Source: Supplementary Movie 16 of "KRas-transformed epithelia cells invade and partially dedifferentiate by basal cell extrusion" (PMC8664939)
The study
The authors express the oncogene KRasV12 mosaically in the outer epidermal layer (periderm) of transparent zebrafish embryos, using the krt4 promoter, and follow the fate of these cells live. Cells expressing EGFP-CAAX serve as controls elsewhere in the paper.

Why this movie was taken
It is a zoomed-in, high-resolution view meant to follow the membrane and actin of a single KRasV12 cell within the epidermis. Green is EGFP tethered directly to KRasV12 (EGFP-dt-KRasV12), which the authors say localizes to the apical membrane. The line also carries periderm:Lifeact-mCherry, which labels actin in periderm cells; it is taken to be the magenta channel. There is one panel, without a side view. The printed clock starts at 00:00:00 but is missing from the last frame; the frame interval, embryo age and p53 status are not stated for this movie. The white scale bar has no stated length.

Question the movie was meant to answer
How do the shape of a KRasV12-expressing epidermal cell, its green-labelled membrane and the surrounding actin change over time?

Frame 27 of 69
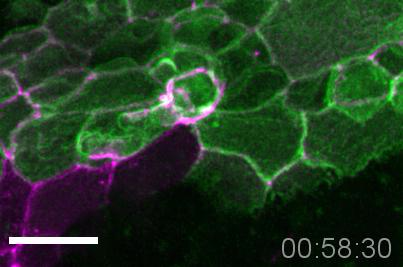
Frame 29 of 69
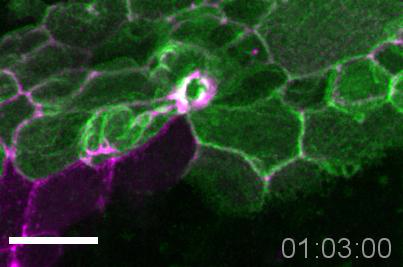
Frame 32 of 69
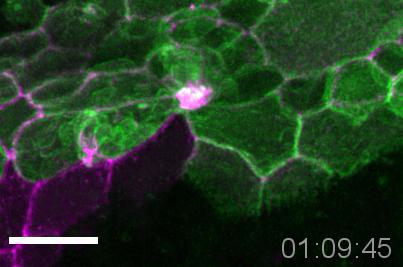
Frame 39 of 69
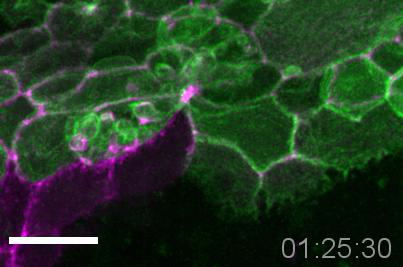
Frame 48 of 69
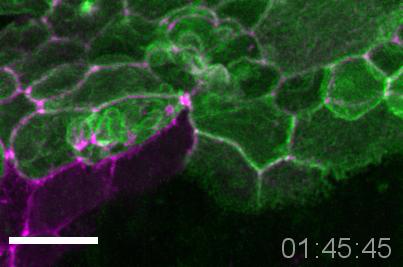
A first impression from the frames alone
The zone of actin-lined loops shifts progressively away from the closure site. Seen: loops occupy the nearer cell (frames 26 to 45), concentrate at its end overlapping the farther cell (47 to 53), straddle the junction (55), reach the farther cell's Lifeact-only side (59 to 62), and leave small spheres or dense bodies beyond that border (65 to 69). Inference: this could be a migrating blebbing body, fragments dispersing, or activity spreading between cells. The ordered path makes two unrelated bleb episodes less attractive, but loops cannot be followed individually between frames.

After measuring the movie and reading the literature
Extruded cell's membrane pieces scatter under neighbouring cells
In one filmed event, after a cancer-gene-bearing skin cell is squeezed out of the fish epidermis, actin-edged membrane loops fill the outline of the nearest neighbour, reach the next cell about an hour later and leave green spheres in unlabelled territory at two places, while another group goes the opposite way, which looks more like scattering pieces than one travelling zone.

This is one extrusion in one embryo, without depth information, and no loop was followed across the junction between the two neighbours. What follows is limited by that.

When the KRasV12 cell is squeezed out of the epidermis, its actin ring closes by about frame 30. Loops of green membrane edged with actin then fill the outline of the nearest elongated neighbour. The first reader proposed that this zone moves away through the next cell and past its border. The loops are real and there is an outward order, but it is not a clean travelling zone.

Activity in 5 of 5 bins at 15-32 µm from the closure site starts at frames 25-26; in 4 of 4 bins at 36-49 µm it starts only at 53-58, about an hour later. So the spread is stepped. The near cell is as active (36) as the far cell (34) at frames 55-59. It does fall to 16 by 64-66, which suits a moving body, but recovers to 28 by 67-69. Without the closing ring, the centroid shifts only from 22 to 30 µm and then falls back. A loop already pokes into the far cell at frames 30-33, and another group appears up and right of the ring at the same time.

Green spheres also appear over magenta-only cells, which have no green of their own: beside the near cell at frames 53-56 and below the far cell at 63, while a deeper patch stays flat. They most simply came from a green cell, but the resident neighbours are green too, so the source is inferred. The exit beside the near cell comes first, which means more than one route.

The best account is dispersal of several pieces, possibly around a living blebbing body (about 70%). One migrating blebbing cell, or separate bleb episodes, is not excluded. By eye, pieces leave the site in 3 of 4 other KRas extrusion movies, with Movie 3 unclear; the stepped timing was seen in none of them. The CAAX control has no extrusion and so is no test.

The paper already reports blebbing, apical pinching and migration for this movie; its figure skips the spread. Reviewers raised apoptotic fragments. Dispersal of dying cells by epithelial arms in zebrafish embryos is published. What is left is the hour-long hold and the spheres' location, each from a single event. Fast z-stacks with a nuclear marker, and a membrane label on the green-negative cells, would test both.

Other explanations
1. One intact blebbing cell migrating from near to far (about 15% as the sole account). For: late burst at 53-60, then near activity falls to 16.3; authors describe migration away. Against: near and far active together, opposite up/right group, spheres at two separate places. It may coexist with fragments.
2. Independent bleb episodes in each cell (about 7%). For: the hour-long gap and no tracked crossing; not refuted. Against: loops straddle the junction at 47-55 and both outlines persist afterwards.
3. Blebbing activity spreading between resident cells (about 5%). For: late far onset; the residents carry green, so they could shed the spheres. Against: outlines and junction visible again at 59.
4. Drift, focus or display artefact (about 3%). Against: control patches flat, drift too small.
Not exclusive: phagocytes or epithelial protrusions moving pieces (about 30% as a contributor). For: epithelial arms disperse apoptotic targets in zebrafish embryos. Against: no carrier visible, no phagocyte label.

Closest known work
Nearest opened: PMC13522565 (keyword passages): epithelial arms push apoptotic targets and disperse them at tissue level in zebrafish embryos, without target motility. Same: dispersal among epithelial cells. Differs: early-embryo Bax+ apoptotic targets, not KRas extrusion in periderm. Source PMC8664939 (opened): same movie; blebbing, pinching and migration reported. Abstract only: PMC6400930 (apoptotic bodies engulfed by basal stem cells, no such path); PMC6224566 (vSrc cells split by a pseudo-cytokinetic ring releasing both parts, fate of pieces not in the abstract). Left as new: only the stepped near-then-far timing and the spheres in green-negative territory, in 1 event.

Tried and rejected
A single moving centroid: most of its apparent travel disappears without the closure ring. A 4-SD onset test in the green-negative patches: returned nothing in any patch, because green cells lay in the near and middle patches early on and early values varied in the far one; the later time series and deeper control are reported instead. Per-loop tracking was not done numerically; shapes change too much between frames by eye. Eight literature searches found no account of the stepped spread; only titles and openings are searched.

